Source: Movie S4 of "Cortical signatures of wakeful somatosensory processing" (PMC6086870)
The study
The authors image population voltage across both cortical hemispheres of head-fixed mice through thinned skull, and compare responses to whisker air puffs in lightly sedated ("wakening") and awake animals.

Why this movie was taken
It is the awake condition, shown as regional averages. CaMK2A-tTA;tetO-chiVSFP mice express a ratiometric voltage indicator in cortical pyramidal neurons. Signals were aligned to the Allen Mouse Brain Atlas, averaged within each cortical area and over 16 datasets from 5 mice; right-puff trials were mirrored, so the maps represent puffs to one side. Dorsal view; the inset marks the imaged region and an arrow at the left whiskers, making the right hemisphere contralateral. Each area has one flat colour: red for depolarisation, blue for hyperpolarisation, white for no change (ΔR/R, -0.15% to 0.15%). The puff lasts 20 ms; time is printed in ms, apparently relative to the puff. Frames are about 6.7 ms apart, from -61.54 to 657.74 ms. The meaning of the top-right square is not stated. No scale bar.

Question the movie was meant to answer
In awake mice, which cortical areas of each hemisphere change voltage after a whisker puff, in which direction, and when?

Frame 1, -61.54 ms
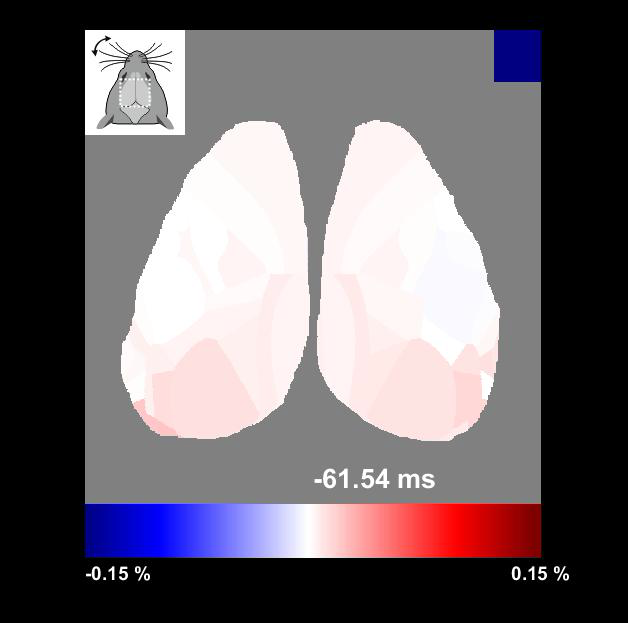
Pyramidal neurons across both dorsal cortical hemispheres report their population voltage here through chiVSFP, mostly as subthreshold membrane potential summed over many cells rather than individual spikes. Motor areas lie toward the nose, somatosensory cortex more laterally, with the large whisker barrel field at its flank, retrosplenial cortex along the midline and visual areas at the back. In rodents, whisker deflection drives trigeminal afferents whose signals cross in the brainstem, relay through the thalamus and reach the opposite barrel cortex within roughly 10 ms. Barrel cortex then excites whisker motor cortex and, through the corpus callosum, the other hemisphere, while recruited interneurons can curtail the excitation. The puff to the left whiskers will test how far, and with which sign, this spreads in an awake brain.

At -61.54 ms, apparently before the puff, the cortex is near baseline. Both barrel fields sit close to zero, the contralateral one very slightly hyperpolarised, while visual and retrosplenial areas are weakly depolarised on both sides. The strongest deviation, still small, is in a small area at the posterolateral edge of the ipsilateral hemisphere. These offsets are probably residual spontaneous activity that averaging has not cancelled, with small edge areas more prone to noise.

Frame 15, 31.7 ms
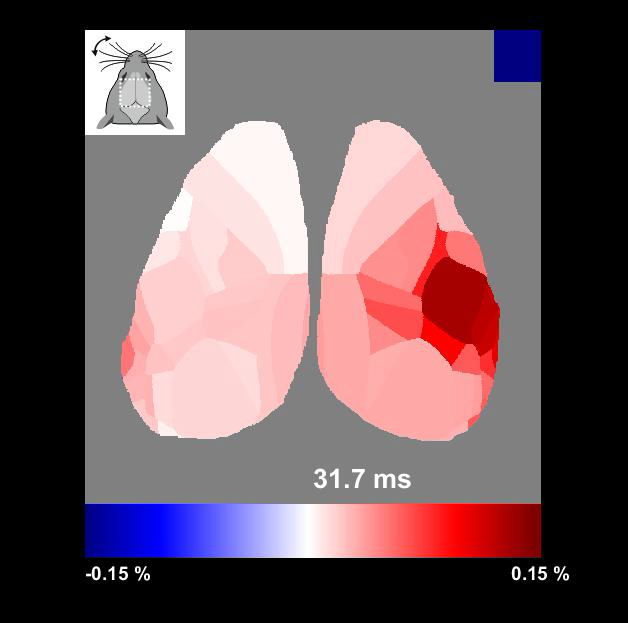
Contralateral barrel cortex has now received the whisker volley. Its pyramidal neurons, still near zero at 18.38 ms, begin to depolarise at 25.04 ms, when the ipsilateral barrel field is still at baseline, and by 31.7 ms they are the most strongly depolarised, close to the top of the scale. Thalamic input probably starts this and recurrent excitation amplifies it. The delay exceeds the roughly 10 ms I quoted, perhaps from air travel and indicator kinetics. The corner square changes briefly around -1.6 ms, consistent with a puff marker, and the earlier posterior offsets had faded by then, supporting spontaneous activity.

Depolarisation is nearly as strong just lateral, probably in secondary somatosensory cortex, which joins barrel cortex within the same frame; in other mouse work it lags by only about 3 ms [PMC6972923]. It is strong in bordering areas too, though scattered light may blur these boundaries. It weakens through limb and motor cortex, and also reaches visual and retrosplenial areas. The ipsilateral hemisphere depolarises weakly and about one frame later, including its barrel field, consistent with callosal excitation, while its medial frontal cortex stays near baseline. A stronger patch at its lateral edge may be an auditory response to puff noise.

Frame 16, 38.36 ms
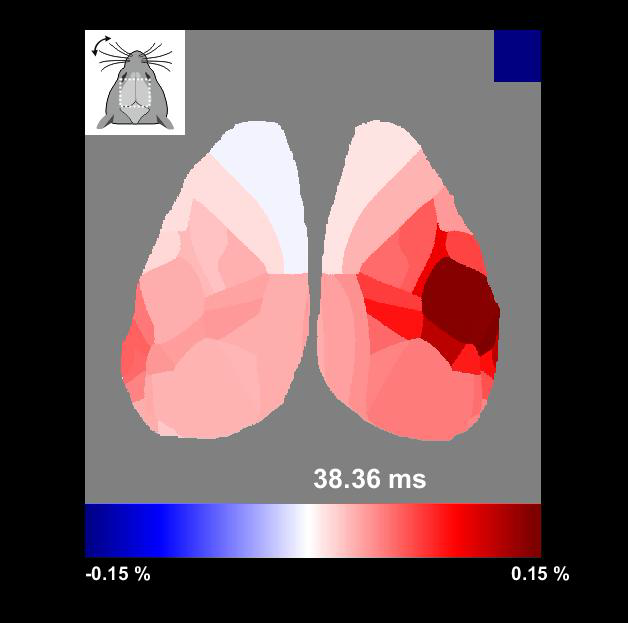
Contralateral barrel cortex is still building its response. Its pyramidal neurons and those of the probable secondary somatosensory cortex beside it now reach the top of the scale, so any further rise or difference between them would be hidden. Depolarisation is also growing behind the barrel field, in the strip bordering visual cortex and in the bands running toward the midline, probably trunk and posterior parietal areas. Primary visual cortex rises too, but contralateral retrosplenial cortex barely changes. This uneven spread suggests corticocortical and lateral excitation, although scattered light could add to it next to the barrel field.

The ipsilateral hemisphere strengthens more modestly. Its barrel field rises, as callosal input would predict, but its lateral edge remains strongest, which still fits a contribution from puff sound. Medial frontal cortex, probably secondary motor, does not join: it stays weakly depolarised contralaterally and dips just below baseline ipsilaterally, too slightly to establish inhibition.

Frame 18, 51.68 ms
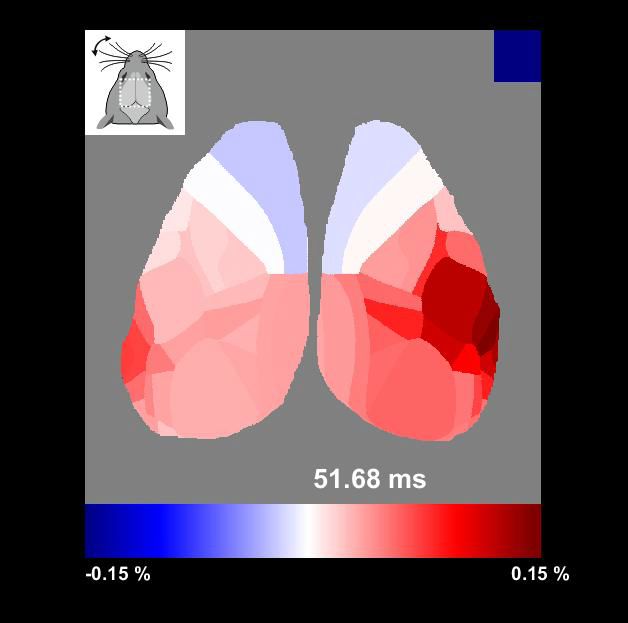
Contralateral barrel cortex has passed its peak: its pyramidal neurons stay near the top of the scale through 45 ms, then begin to repolarise. The puff ended about 30 ms ago, so fading thalamic drive and recruited inhibition probably both contribute. The probable secondary somatosensory cortex stays near the top, so its response outlasts that of barrel cortex, perhaps sustained by corticocortical or separate thalamic input.

Activity is now splitting front from back. Contralateral primary visual cortex has risen and then holds, and midline retrosplenial areas edge upward, while limb cortex declines. Primary motor cortex falls to near baseline on both sides, and secondary motor cortex becomes progressively hyperpolarised, ipsilaterally first. This steady bilateral trend strengthens the earlier hint of a real dip; local inhibition or withdrawn excitatory input could cause it, and voltage alone cannot separate them.

The ipsilateral barrel field weakens slightly as its lateral edge, probably auditory, keeps rising, so callosal input from barrel cortex does not readily explain that edge.

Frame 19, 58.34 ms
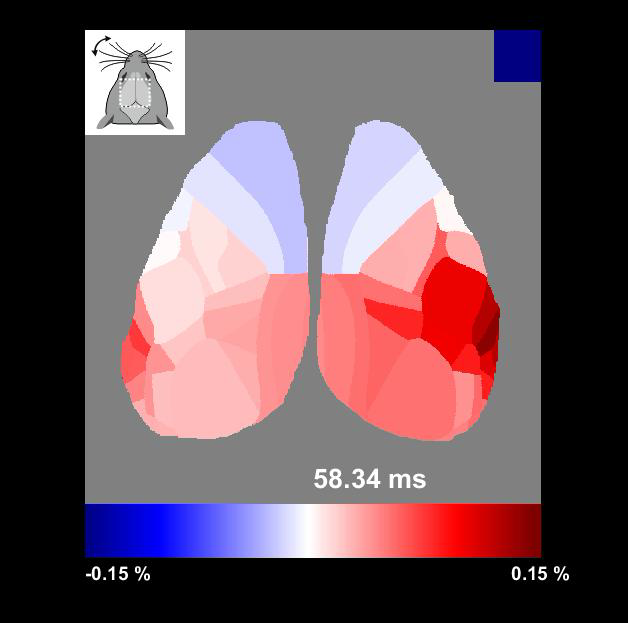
Contralateral barrel cortex is now repolarising clearly. Its pyramidal neurons drop from near the top of the scale to a still strong depolarisation, probably as the brief thalamic volley ends and feedforward and recurrent inhibition restrain the local circuit. Limb cortex on that side falls too. The strongest remaining response is at the lateral edge, just behind the likely secondary somatosensory area. It mirrors the strongest ipsilateral patch, so part of what I called secondary somatosensory cortex may be auditory, responding on both sides to puff noise.

The front-back split deepens. Primary motor cortex crosses below baseline in both hemispheres, joining secondary motor cortex, while retrosplenial cortex keeps rising bilaterally. Because these trends oppose each other, a uniform brain-wide shift cannot explain them. Withdrawn excitation or recruited inhibition could hyperpolarise motor cortex; midline corticocortical or thalamic input may drive retrosplenial cortex. The ipsilateral barrel field keeps fading, as expected if its callosal drive is declining.

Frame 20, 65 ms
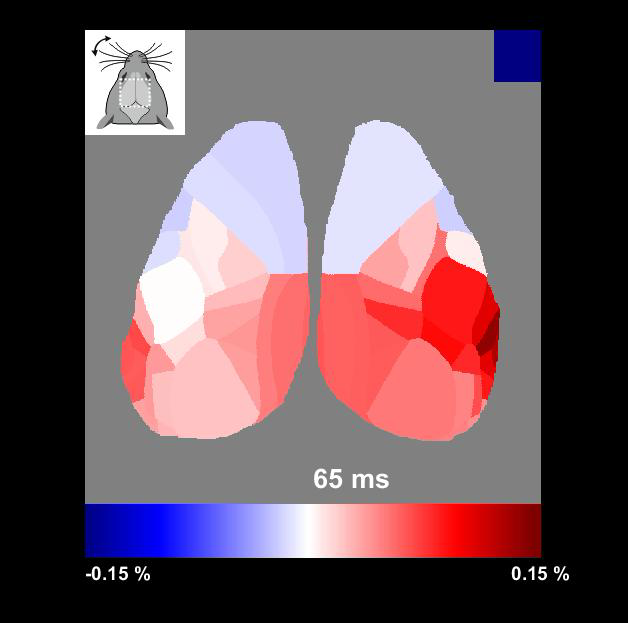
Barrel cortex is repolarising in both hemispheres, but from very different levels. Ipsilateral barrel pyramidal neurons have returned to baseline, while the contralateral barrel field falls by a slightly larger step, from about 0.10% to 0.085%, yet stays strongly depolarised. Weak callosal excitation probably fades early, perhaps cut short by local interneurons it recruits, whereas the larger contralateral response simply has further to decay and may be prolonged by recurrent excitation. The likely secondary somatosensory area beside contralateral barrel cortex falls in step with it, but the patch behind it remains near the top of the scale. This divergence supports a separate, possibly auditory, response there.

Hyperpolarisation is shifting within frontal cortex: secondary motor cortex eases back toward baseline on both sides, while primary motor cortex dips slightly further. The anterolateral edges, probably face and mouth somatosensory cortex, also fall, going below baseline at the front on both sides and farther back ipsilaterally. Retrosplenial cortex keeps rising bilaterally while primary visual cortex holds, so the midline response is not simply following vision.

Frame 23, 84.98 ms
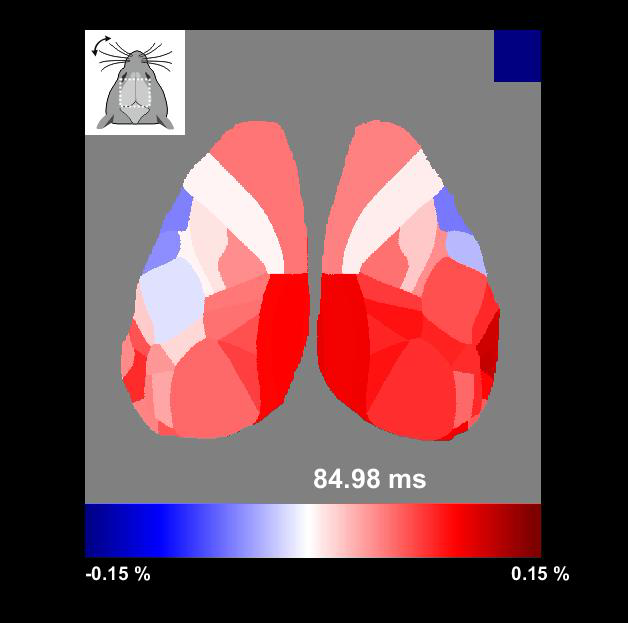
The response is moving from the whisker pathway to a bilateral midline network. Contralateral barrel cortex keeps repolarising and is overtaken by retrosplenial cortex, which climbs steadily and almost symmetrically. Secondary motor cortex reverses from hyperpolarised to clearly depolarised in both hemispheres, so the dip in its average was transient. Primary motor cortex only just passes baseline, but this average hides two opposite responses: in the companion pixel map of the same awake data at 78 ms, its posterior medial part is already depolarised while its anterolateral part is strongly hyperpolarised, continuous with the hyperpolarised lateral margin of secondary motor cortex. Secondary motor and retrosplenial areas are reciprocally connected in mice [PMC12014379], so the midline rise may be a shared cortical or thalamic drive linked to arousal, orienting or movement onset, which voltage alone cannot distinguish.

Primary visual cortex also strengthens on both sides, fastest late in the interval and after retrosplenial cortex was already rising, so it probably follows rather than leads.

The ipsilateral barrel field slips slightly below baseline and stays there, while the probable face and mouth areas hyperpolarise more deeply on both sides, then level off. Surround or interhemispheric inhibition could contribute, as could lost excitation. The contralateral posterolateral patch just behind the likely secondary somatosensory area, possibly auditory, declines by nearly a fifth and is now only narrowly ahead of retrosplenial cortex.

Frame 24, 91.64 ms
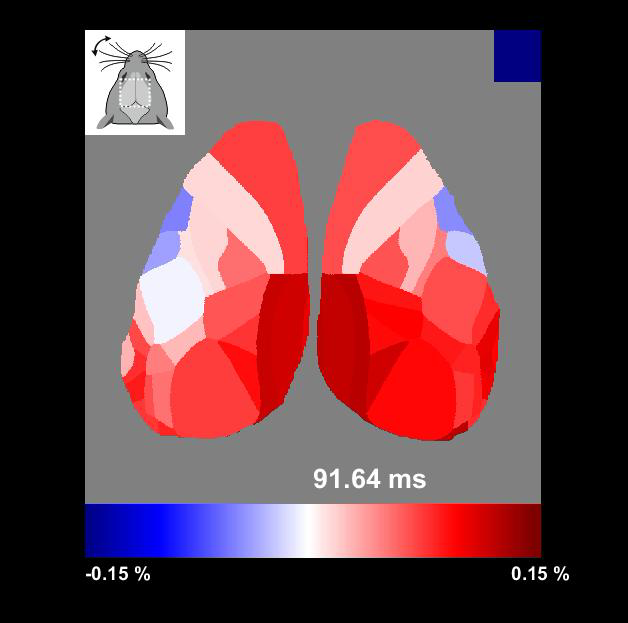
The midline network now dominates the response. Retrosplenial pyramidal neurons depolarise sharply and almost equally in both hemispheres, overtaking the contralateral posterolateral patch, which is falling. Secondary motor cortex climbs with them, while primary motor cortex rises only weakly. This joint rise fits the shared drive suggested earlier, and it is too fast for a blood-flow response, though movement could still contribute.

Behind the midline, depolarisation is graded: strongest in retrosplenial cortex, then in the wedge beside it, probably medial higher visual cortex, then in primary visual cortex. Retrosplenial input could recruit these connected areas, with scattered light adding some of the gradient. All are stronger contralaterally, so the bilateral drive probably adds to a remaining whisker-side bias.

Contralateral barrel cortex, by contrast, barely changes, so its repolarisation has paused and it is not driving the midline surge by a fresh rise of its own. The ipsilateral barrel field eases back toward baseline, while the probable face and mouth areas stay hyperpolarised.

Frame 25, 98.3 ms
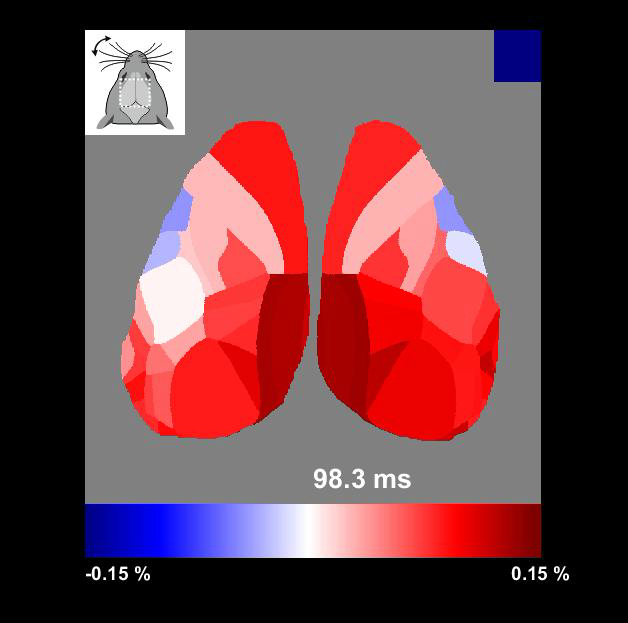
Depolarisation is now spreading outward from the midline network into almost the whole dorsal cortex of both hemispheres. Retrosplenial pyramidal neurons stay in the lead and approach the top of the scale, while secondary motor and primary visual cortex rise strongly with them. Limb and primary motor cortex follow more modestly. Even the ipsilateral barrel field crosses to just above baseline, and the hyperpolarised face and mouth areas ease slightly toward it. The unequal steps argue against a simple uniform offset; a widespread thalamic or neuromodulatory drive, acting most strongly on midline and visual circuits, is a plausible guess, with movement still possible.

Contralateral barrel cortex gains only slightly, probably by sharing this drive, since the bilateral rise gives no sign of a new whisker volley. Visual and retrosplenial areas keep their contralateral bias, but secondary motor cortex is marginally stronger ipsilaterally, so whisker-side bias does not extend to every area in the network.

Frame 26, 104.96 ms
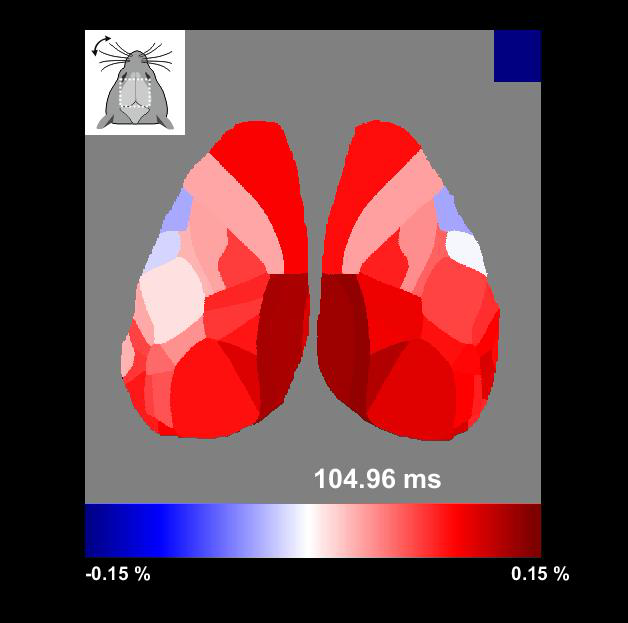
The midline network is nearing a plateau while the areas around it catch up. Retrosplenial pyramidal neurons, still the most depolarised, gain only slightly in both hemispheres, whereas primary visual, secondary motor and limb cortex keep climbing. Primary motor cortex remains weak but rises too. The shared drive is probably levelling off at the midline first while corticocortical spread, or slower local recruitment, continues elsewhere.

Contralateral barrel cortex stays essentially flat, but the ipsilateral barrel field moves further above baseline and the probable face and mouth areas lose more of their hyperpolarisation. The barrel fields are therefore becoming less unequal without a new contralateral rise that could explain it through the callosum, which favours a common bilateral input.

The posterolateral patches, possibly auditory, go the other way: both repolarise while nearly everything else rises or holds. This supports a separate response, perhaps to puff noise, that is now decaying, and again argues against a uniform optical offset.

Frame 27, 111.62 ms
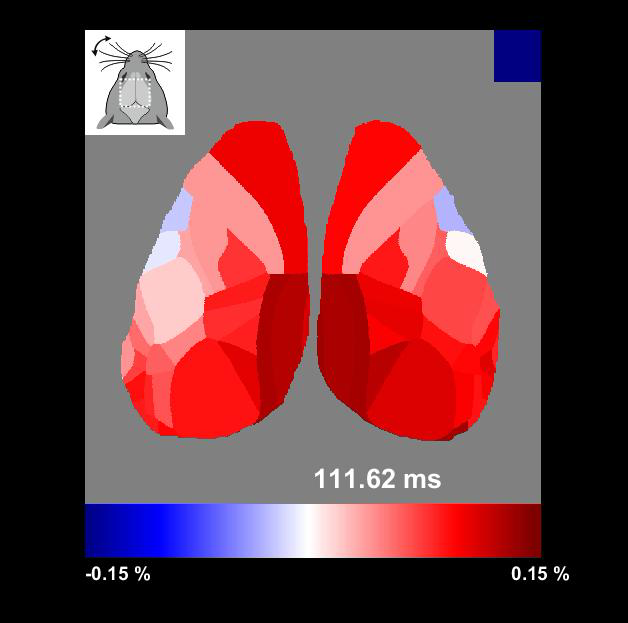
The midline network has reached its plateau. Retrosplenial pyramidal neurons, still the most depolarised, ease very slightly in both hemispheres, perhaps because local inhibition or adaptation now balances their drive. Secondary motor cortex keeps rising, keeping its slight ipsilateral lead, while primary motor cortex gains a little. Primary visual cortex inches up contralaterally and holds ipsilaterally. The frontal and retrosplenial nodes therefore share a response without following identical time courses, as expected if local circuits shape a common input.

Lateral somatosensory cortex continues to catch up. The ipsilateral barrel field depolarises further while contralateral barrel cortex stays flat, again favouring bilateral drive over fresh callosal input. The probable face and mouth areas lose more hyperpolarisation, and the rear one on the contralateral side reaches baseline.

The likely secondary somatosensory area beside contralateral barrel cortex goes the other way, falling by about a fifth in one frame, so its remaining whisker response is fading while barrel cortex holds. Ipsilaterally, the patch just behind the likely secondary somatosensory area, possibly auditory, also falls clearly. The outermost ipsilateral strip rises a little, but by about as much as it fluctuates before the puff, so it is weak evidence of renewed activity.

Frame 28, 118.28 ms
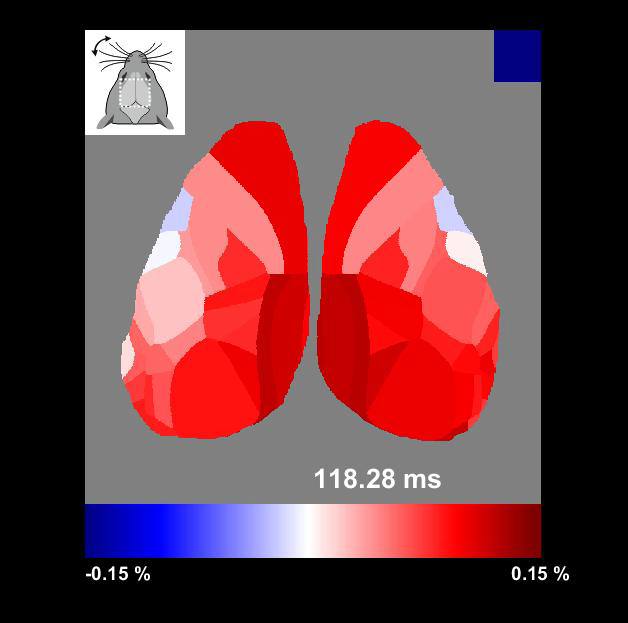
The midline network has started to repolarise. Retrosplenial pyramidal neurons fall clearly in both hemispheres, slightly more in their medial part, while the strip beside it, probably lateral agranular retrosplenial cortex, falls too but stays strongest. The wedge next to that, probably medial higher visual cortex, also declines, by about as much on the contralateral side. A weakening shared drive, local inhibition or adaptation could cause this. Contralateral primary visual cortex declines as well, while its ipsilateral partner holds, so the hemispheres are converging as the contralateral bias shrinks. Secondary motor cortex holds its level, so the frontal node outlasts the retrosplenial peak.

Lateral somatosensory cortex still moves toward depolarisation where it had lagged. The ipsilateral barrel field rises slightly and the front face or mouth areas lose more hyperpolarisation, although contralateral barrel cortex dips slightly. These opposite small steps again argue against fresh callosal drive from barrel cortex.

The far lateral ipsilateral edge, possibly auditory, falls almost to baseline and the patch behind it weakens. The contralateral patch just behind the likely secondary somatosensory area falls as well, so the possible auditory responses are fading on both sides.

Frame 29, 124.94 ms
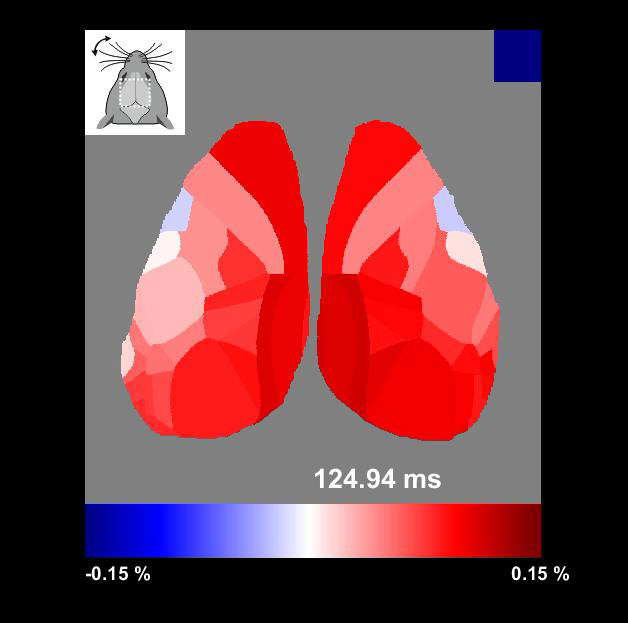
The midline network keeps repolarising as a block. Retrosplenial pyramidal neurons fall again in both hemispheres, the medial part and the lateral strip by nearly the same amount, and the wedge beside them, probably medial higher visual cortex, falls with them, more steeply on the ipsilateral side. This is as expected if shared input is fading or retrosplenial drive to its neighbours is weakening. Primary visual cortex slips only slightly on both sides, so the hemispheric convergence I noted has not clearly continued there.

Contralateral to the puff, the probable secondary somatosensory area beside the barrel field slides a little further, while the patch just behind it, possibly auditory, drops more, by about a fifth. Only patches farther back, perhaps posterior auditory or temporal association cortex, stay strong, so these posterolateral areas do not share one time course. Contralateral barrel cortex barely falls.

Secondary motor cortex nearly holds and primary motor cortex is steady, so frontal activity still outlasts the retrosplenial peak. The rear face or mouth areas edge upward, the ipsilateral one reaching just above baseline, but the front ones stay hyperpolarised and their recovery has paused.

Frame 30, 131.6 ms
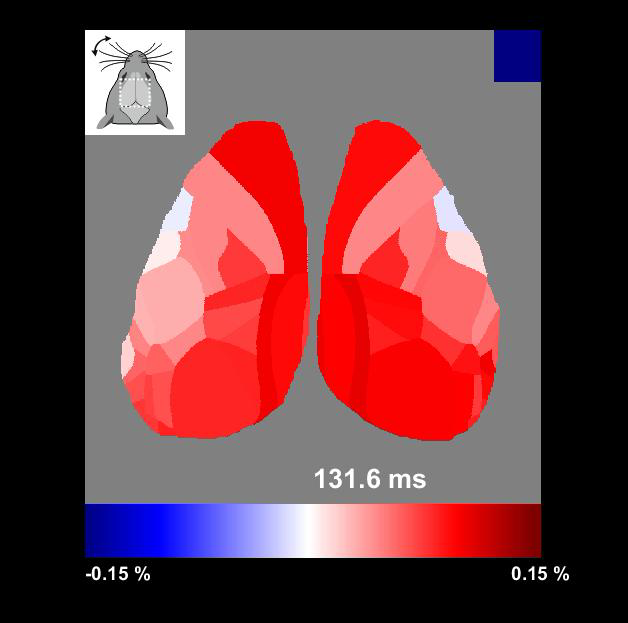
The midline network keeps repolarising, again fastest in its medial part. Medial retrosplenial pyramidal neurons drop clearly in both hemispheres, while the lateral strip falls but stays above them. Secondary motor and primary visual cortex decline much less. Ipsilaterally, secondary motor cortex is now slightly more depolarised than medial retrosplenial cortex, and contralaterally, primary visual cortex has drawn about level with it. The network is therefore winding down unevenly, probably because local inhibition or adaptation adds to a fading shared drive.

Lateral somatosensory cortex continues to even out. Contralateral barrel cortex and the probable secondary somatosensory area beside it fall a little, while the ipsilateral barrel field rises slightly. The front face or mouth areas resume losing hyperpolarisation on both sides, so the pause I noted at 124.94 ms was brief; surround inhibition may be wearing off there, or excitation returning.

The contralateral patch just behind the secondary somatosensory area, possibly auditory, keeps falling and is now near barrel level. The patches farther back hold, close to the retrosplenial strip, so they are behaving more like neighbouring visual cortex than like that fading patch.

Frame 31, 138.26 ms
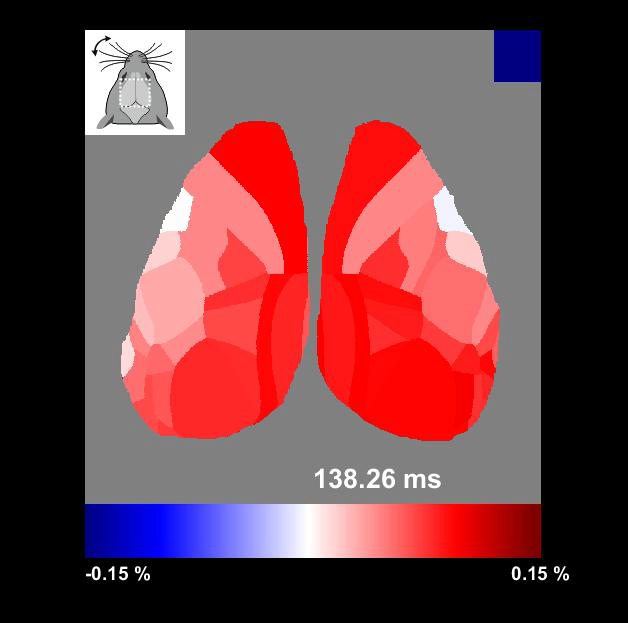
The midline network keeps repolarising, and its lead has passed from retrosplenial cortex alone to several areas at once. Medial retrosplenial pyramidal neurons again fall clearly in both hemispheres, and the lateral strip falls with them. Contralateral primary visual cortex declines only slightly, so it now exceeds medial retrosplenial cortex and nearly matches the strip, while the visual area just lateral to it stays marginally stronger. Sustained visual depolarisation probably reflects slower local recurrence or its own thalamic input, since retrosplenial drive alone should fade with its source. Secondary motor cortex eases slightly on both sides, keeping its ipsilateral lead.

The probable face and mouth areas still depolarise as the midline declines: the front ipsilateral area reaches baseline, its partner nearly does, and both rear areas rise. Lost inhibition or delayed excitation would fit. Both barrel fields are almost steady.

The contralateral patches farther back along the lateral edge, which held at 131.6 ms, now weaken too, while the patch just behind the secondary somatosensory area stops falling.

